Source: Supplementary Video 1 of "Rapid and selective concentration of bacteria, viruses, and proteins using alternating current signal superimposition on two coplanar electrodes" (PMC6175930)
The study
The authors apply alternating-current (AC) signals to two flat, transparent indium tin oxide electrodes on glass, 25 µm apart, under a small well of liquid. They test low-frequency signals meant to drive fluid flow (electroosmosis, EO), high-frequency signals meant to exert force on particles (dielectrophoresis, DEP), and the two added together.

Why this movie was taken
It compares four kinds of particle under four treatments. Columns: positive control (solution, no signal), AC EO, AC DEP, AC EO + DEP. Rows: E. coli K-12 (blue, DAPI) and 1-µm polystyrene beads (red), prepared as a mixture in dilute buffer; MS2 bacteriophage (red, rhodamine B) and troponin I antibody (green, FITC), each diluted in water. Inverted fluorescence microscope, focused on the electrode surface. In the experiments, signals lasted 30 s for bacteria and beads, 1 min for virus and antibody. Labels give playback as real time for the top two rows, 4x for MS2 and 2x for antibody. No clock or scale bar is visible.

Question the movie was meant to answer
How does each kind of particle move and distribute around the electrodes under each signal, and do the treatments differ?

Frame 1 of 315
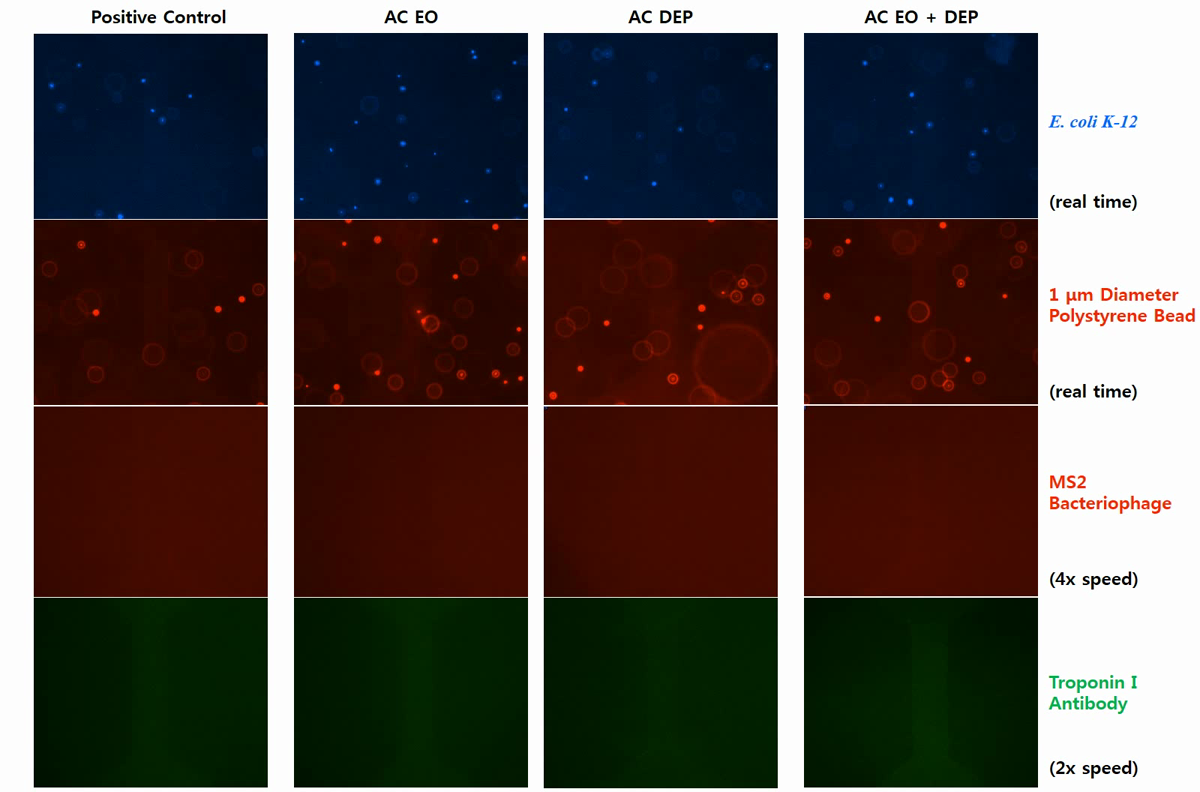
Four kinds of particle, spanning about a hundredfold in size, are suspended over a pair of electrodes, and the experiment asks whether flow, field force or both can gather them. E. coli is a micrometre-scale cell whose thin insulating membrane encloses conductive cytoplasm. In other work, high-frequency fields couple through that membrane and can pull cells in dilute buffer toward strong field at electrode edges. Polystyrene beads match the cells roughly in size but lack this interior. MS2 (about 27 nm) and antibody (about 10 nm) should be much harder to hold, because dielectrophoretic force falls with particle volume while Brownian motion grows. Electroosmotic flow drags all sizes similarly, so it could deliver particles to where the short-range force acts.

For now, every suspension looks dispersed. DAPI-labelled cells and beads are scattered over gap and electrodes alike, sharp points lying near the electrode surface and wide rings marking particles at other depths. The AC EO panels hold somewhat more particles, probably by chance. MS2 gives an even rhodamine haze of unresolved virions. FITC-antibody signal is slightly stronger along the gap, clearest under EO + DEP, but the control shows the band too, so it probably reflects the electrode's optics or passive adsorption on glass rather than capture.

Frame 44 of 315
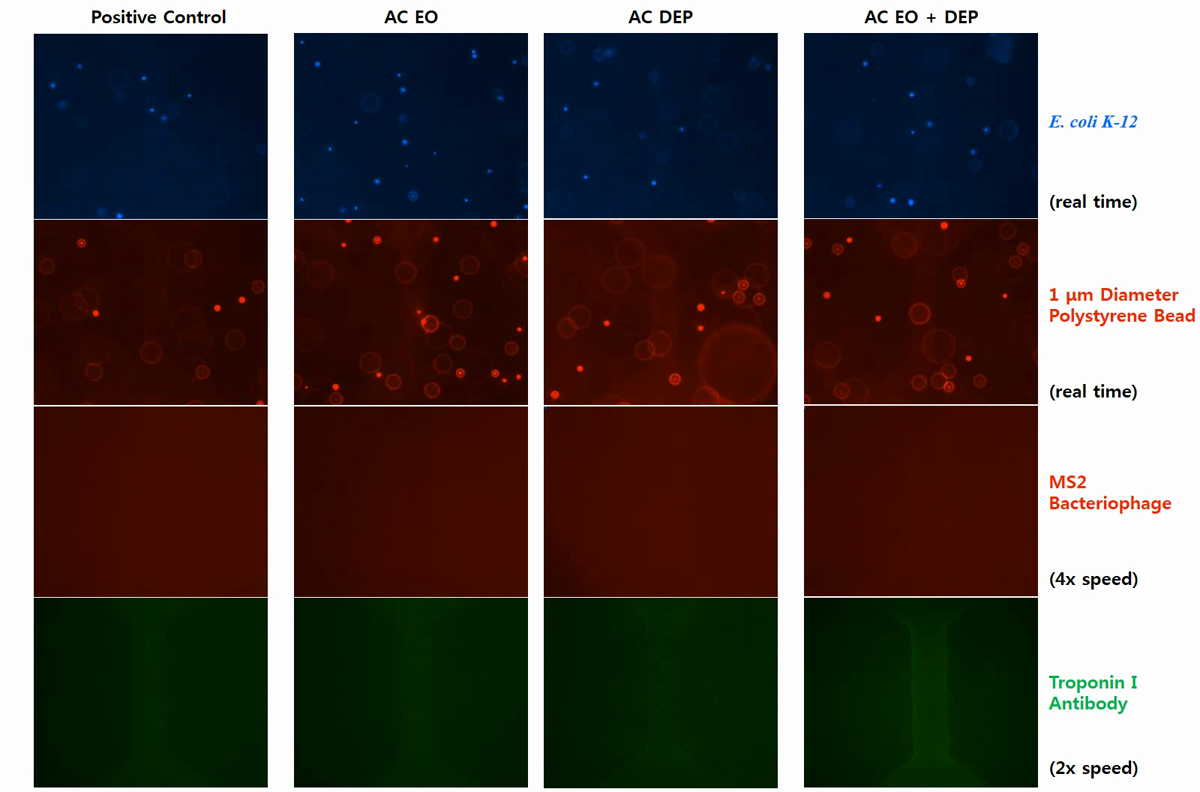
The antibody is the first to respond, and only the combined signal produces a clear response. Under EO + DEP, FITC signal rises along the gap and begins to sharpen into thin, slightly beaded lines at both electrode edges, faintly including where they flare at the ends. The lines are still weak, barely above the brighter gap between them. Edges are where the field gradient is steepest, so flow is probably sweeping antibody inward and dielectrophoresis retaining some of it there. Single 10-nm molecules should be hard to hold, so the beading may mean small aggregates; a focus shift could also sharpen edges, but explains the added brightness less well. This rise goes beyond the passive band I described earlier, which persists unchanged in the control. Under DEP alone, the antibody shows at most a faint trace at the flared corners.

E. coli and beads make only small displacements in every treatment, much like the control, consistent with Brownian motion or slow drift. MS2 remains an even haze. Their signals have probably not started yet, since the panels need not be synchronised.

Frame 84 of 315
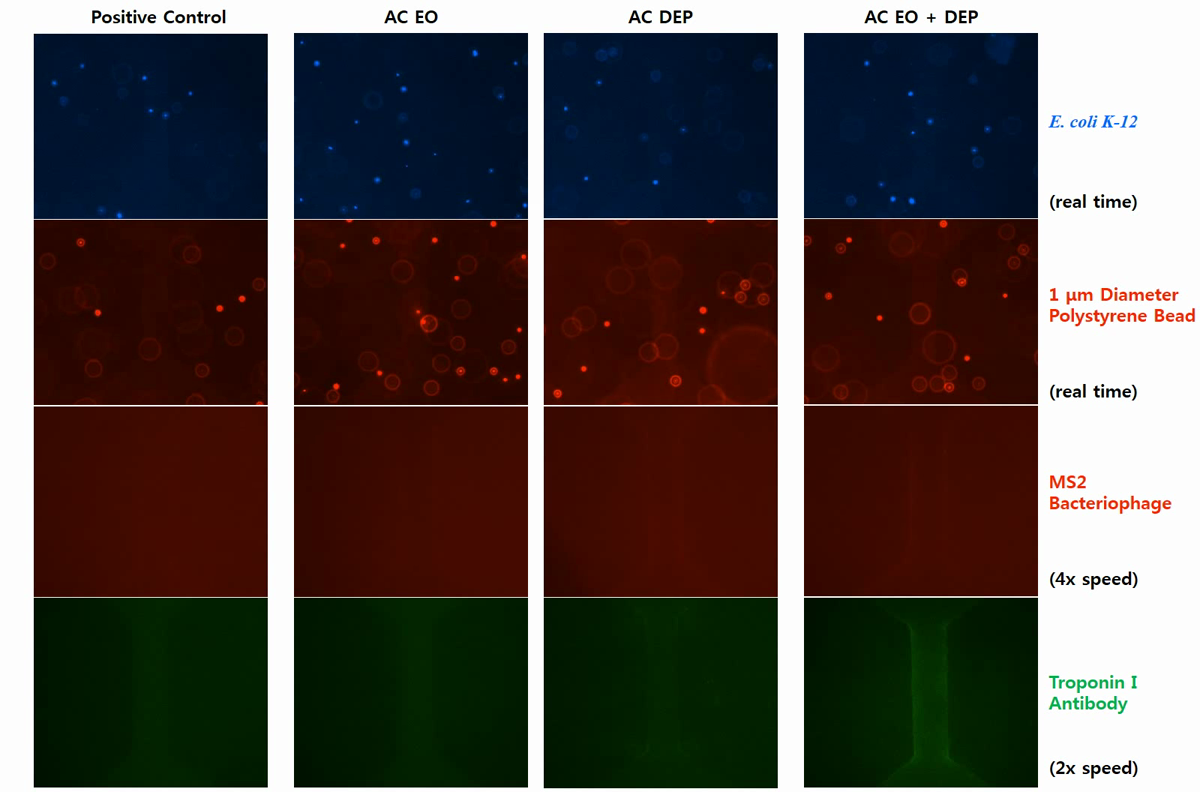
MS2 now begins to gather where the antibody did. Under EO + DEP, the even rhodamine haze gains faint lines along the gap edges, while the control and EO alone stay uniform. DEP alone gives a weaker trace, close to the noise. The virions are probably being carried to the edges by flow and held loosely there. This row plays at 4x, so its build-up is slower in real time than the antibody's. Larger MS2 should be easier to hold than antibody, so the weak signal may reflect dimmer labelling or higher background, or a later signal start.

Antibody under EO + DEP is still accumulating: its edge lines more than double in contrast against the gap, and the flared corners stand out, so arrival still exceeds escape. Under DEP alone, FITC strengthens slightly at the flared corners but not along the straight edges. The field is probably most concentrated at those corners, so capture there needs no flow, although it remains weak.

E. coli and beads still only jitter or drift slightly, in all treatments, so neither directed flow nor trapping is evident yet.

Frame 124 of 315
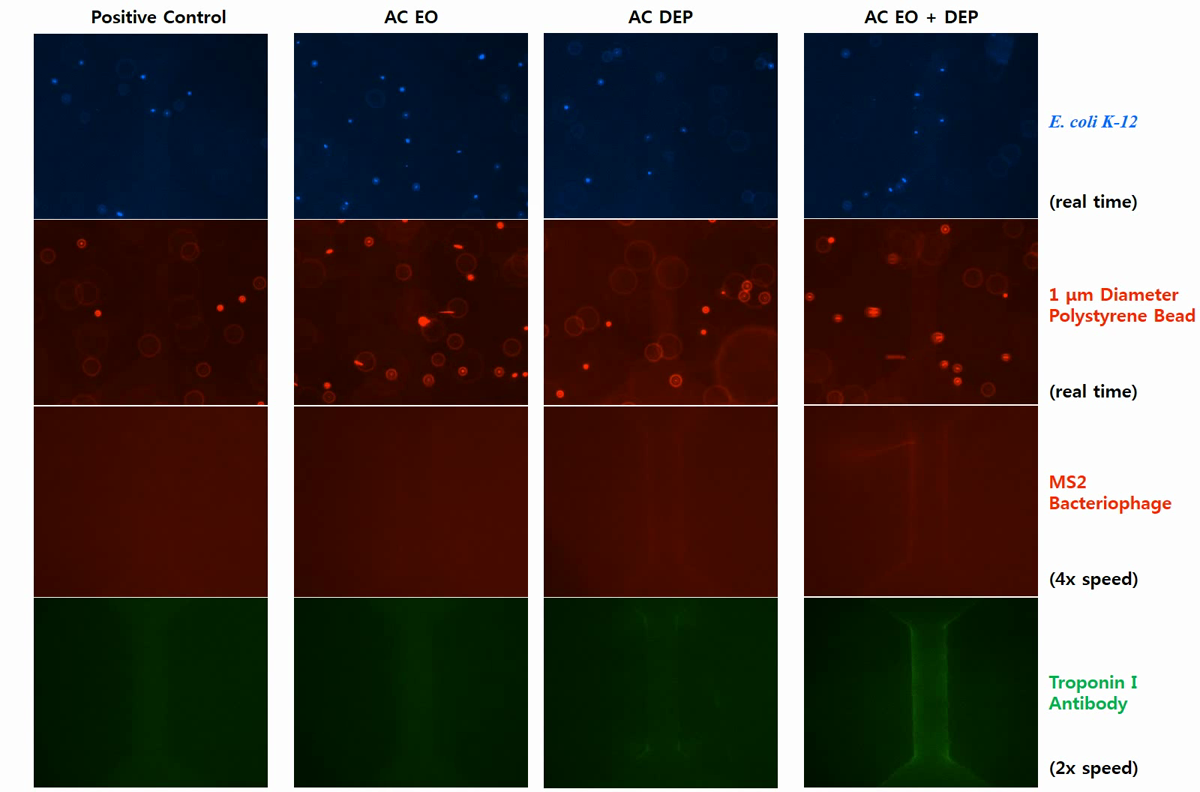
E. coli capture begins abruptly under EO + DEP, within a few frames of frame 104. Cells lying near the gap snap onto its edges and stay there: by now two sit on each straight edge and two or three on a lower flare. Cells farther out over one electrode are swept away from the gap and defocus. Beads start moving at the same time, streaking across the electrodes at right angles to the gap edges, while rings over the gap shrink as those beads approach the surface. That fits electroosmotic flow descending over the gap and running outward along the electrodes. Under EO alone, bead streaks appear toward the end and cells shift outward without being held. Under DEP alone, one cell just beside an edge moves several micrometres onto it and stays, so the trap works locally without flow; beads barely move.

MS2 edge lines strengthen under EO + DEP. A bright spot then appears on one edge and stretches into a plume running outward over the electrode, probably a clump delivered from above and smeared by the surface flow. Antibody keeps gaining at the edges under the combination, and at the flared corners under DEP.

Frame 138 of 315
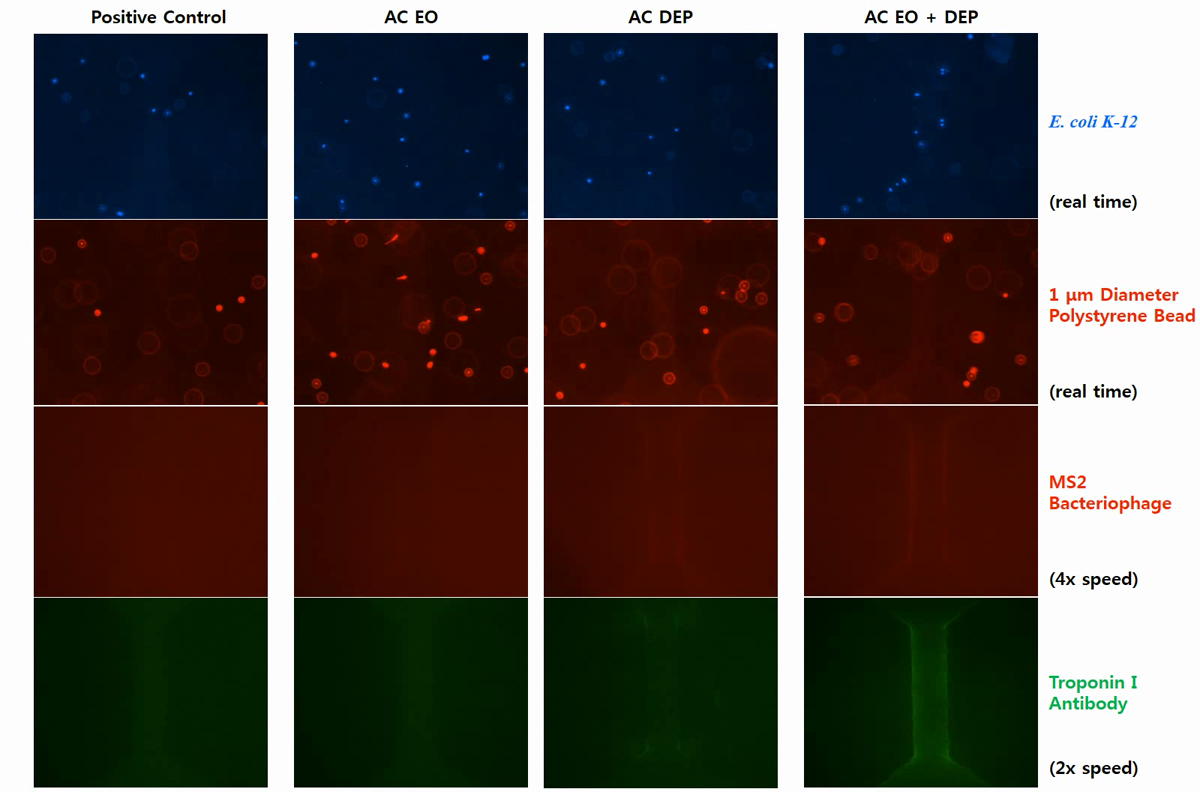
E. coli and beads part company under EO + DEP, which points to selective trapping. The cells already on both gap edges and the flared corner hold their places while flow continues; a second cell settles beside one on an edge, and another comes toward focus near the opposite edge. Beads from the same mixture are carried through: one leaves the gap and speeds up over one electrode, while two others travel outward over the opposite electrode and defocus. The cells' conductive interior probably gives stronger attraction to high field, whereas beads are weakly held or repelled. Near the surface the flow runs outward from the gap, so fresh particles probably arrive from above.

Under EO alone, beads keep streaking and several cells drift outward. DEP alone now captures more than its first cell: a cell about 9 µm outside the opposite edge moves onto that edge, and another sharpens on the first edge, making three. Their inward motion without any matching bead stream fits attraction rather than flow.

The MS2 plume fades, so it was transient transport, while the edge lines remain. Antibody changes little over this interval.

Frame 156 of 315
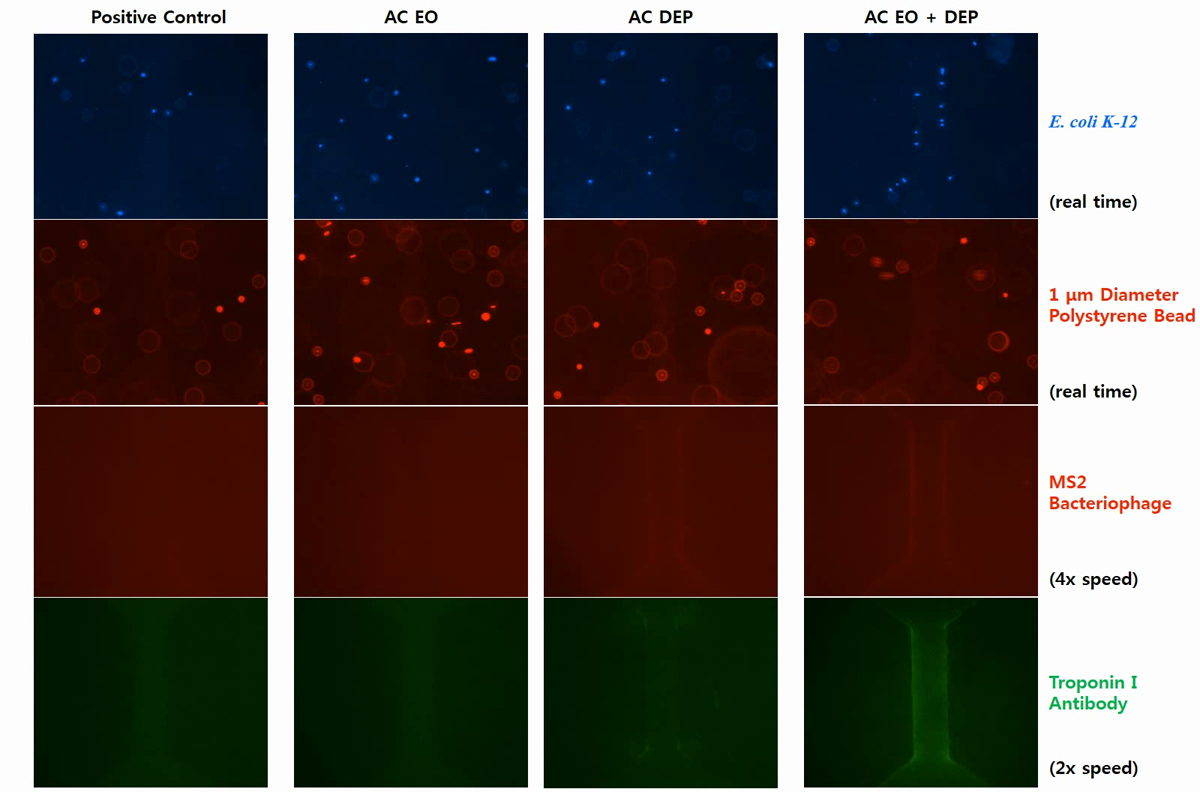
E. coli keep accumulating on the electrode edges under EO + DEP while beads pass through, so flow appears to act as the supply and dielectrophoresis as the selective hold. Cells already trapped keep their places; a cell just beside one edge comes into focus on it, and newly arrived cells join the opposite edge. Another appears near a flared corner and creeps inward, against the outward surface flow, suggesting that attraction exceeds drag there.

Beads now reveal the circulation directly. Broad, defocused rings above the gap shrink as those beads descend, then streak outward over both electrodes, supporting the inferred delivery from above. A bead that left earlier travels farther out and spreads into a ring, probably rising on the return flow.

Under EO alone, beads keep streaking and cells shift without lining the edges: transport without retention. Under DEP alone, the three edge cells stay and no new one joins, though a cell near the upper gap is coming into focus, so recruitment is slow. The in-focus beads nearest the gap move outward instead, about 7 µm on one side and 2 µm on the other, hinting at repulsion or weak outward flow. Antibody changes little, and MS2 lines hold or brighten slightly.

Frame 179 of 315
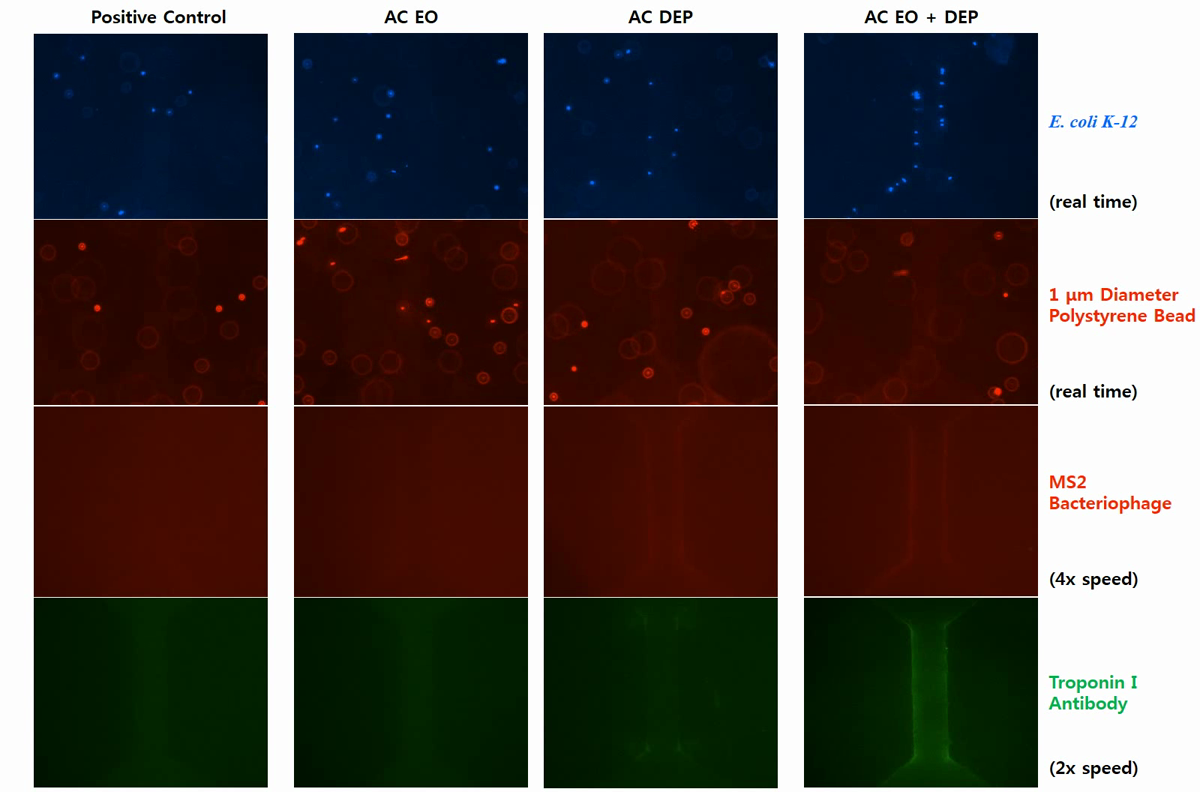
E. coli capture under EO + DEP now shifts to the sparser gap edge. New cells settle between those already there, and one site brightens and widens, probably from several cells bunching. Cells on the opposite edge stay put, so the hold outlasts continued flow. The cell near the flared corner has stopped creeping inward, perhaps where drag and attraction balance. Beads still pass through, streaking outward near the gap; one far out over the electrode spreads into a larger ring, consistent with rising.

EO alone shows what the flow does to unheld cells: those over both electrodes move away from the gap, one leaves the gap and accelerates until it streaks, and another blurs and fades, probably lifted.

DEP alone keeps recruiting slowly. The cell that had come into focus near the upper gap crosses about 12 µm to one edge and stays, making four on the straight edges, while a fifth sharpens as it approaches the opposite edge. The trap therefore works, but probably draws only from nearby liquid. MS2 lines continue to strengthen gradually under DEP and EO + DEP, so capture has not saturated; antibody changes little.

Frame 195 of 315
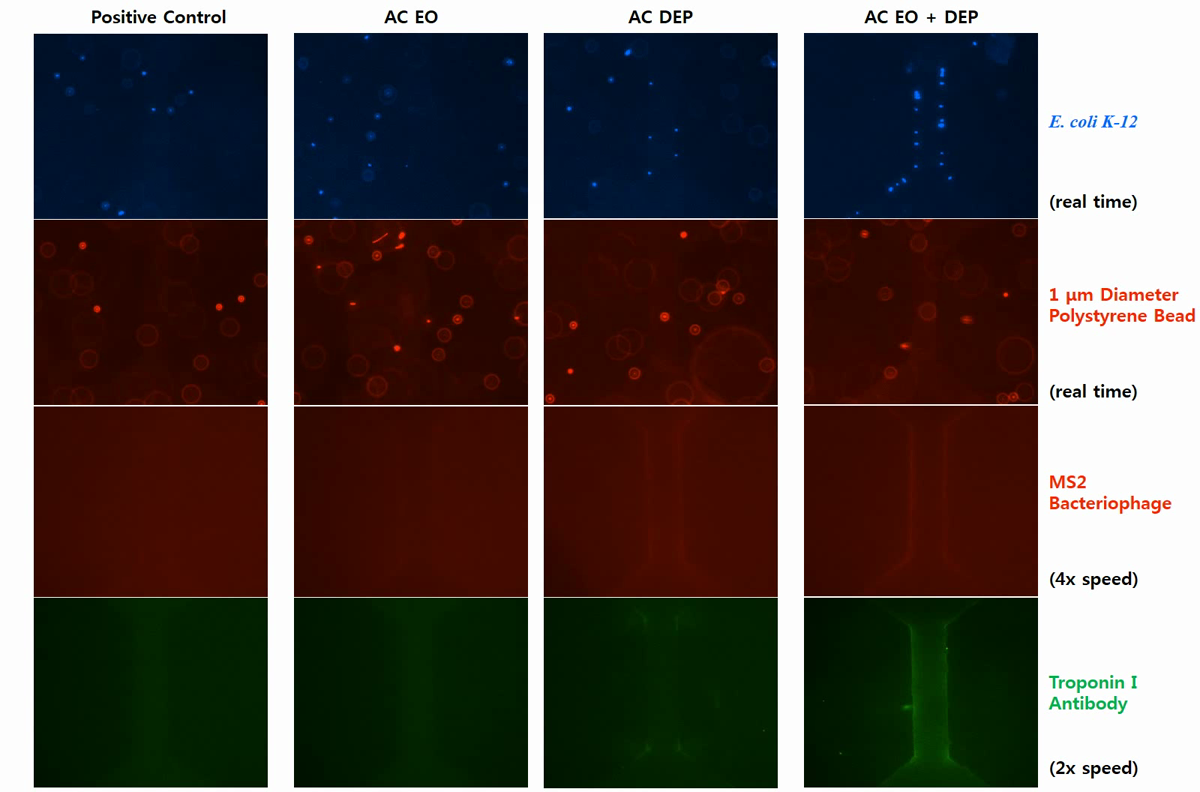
E. coli capture under EO + DEP now shifts back to the edge that gained little in the previous interval. One site there brightens, probably as another cell joins it, and two more cells settle lower down, while the other edge adds only one and all held cells keep their places. Another, still defocused, hovers near the upper end of that other edge. Beads from the same mixture are not kept: two move outward over opposite electrodes as a broad ring lingers above the gap.

EO alone shows the flow's speed profile. One bead pauses at the gap edge, then shoots outward as a streak that shortens; another on the opposite side slows sharply and defocuses. Drag is thus strongest near the gap, where slip at the electrode surface is probably fastest. Cells keep drifting away and blurring.

DEP alone gains a fifth E. coli on the straight edges as the approaching cell settles, and a second cell joins one on an upper flare. MS2 under DEP now has about as much total excess signal along the gap as under the combination, but spread more broadly, with its brighter edge peak only about half as high. Under EO + DEP, an antibody speck appears beside one edge, probably an aggregate.

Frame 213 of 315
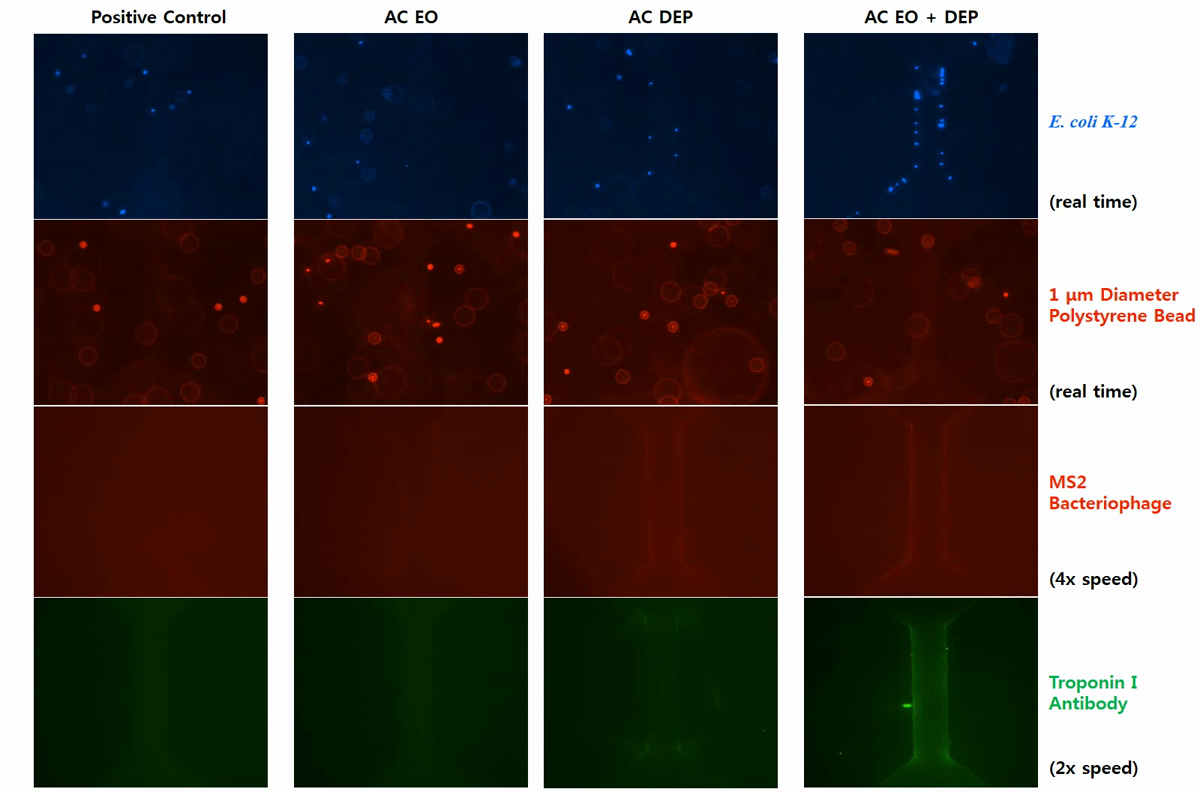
E. coli capture under EO + DEP completes a step that was pending: the defocused cell hovering near the upper end of one edge comes into focus and settles on that edge. Another cell fills a space lower on the same edge, while its neighbours stay put, so flow is still delivering cells to free trapping sites. Beads there still pass outward over the electrodes without lining the edges.

EO alone shows where unheld particles go. Beads that streaked out from the gap slow within a short distance and spread into rings, and cells over the electrode blur as well. Both are probably being lifted from the surface on the return flow.

DEP alone keeps its edge cells. Several beads on both sides of the gap drift the same way, suggesting weak bulk drift rather than attraction to the edges.

Under EO + DEP, the antibody speck beside one edge brightens and lengthens without leaving, probably an aggregate growing or coming into focus. A small spot also appears on an MS2 edge line, perhaps clumped virions.

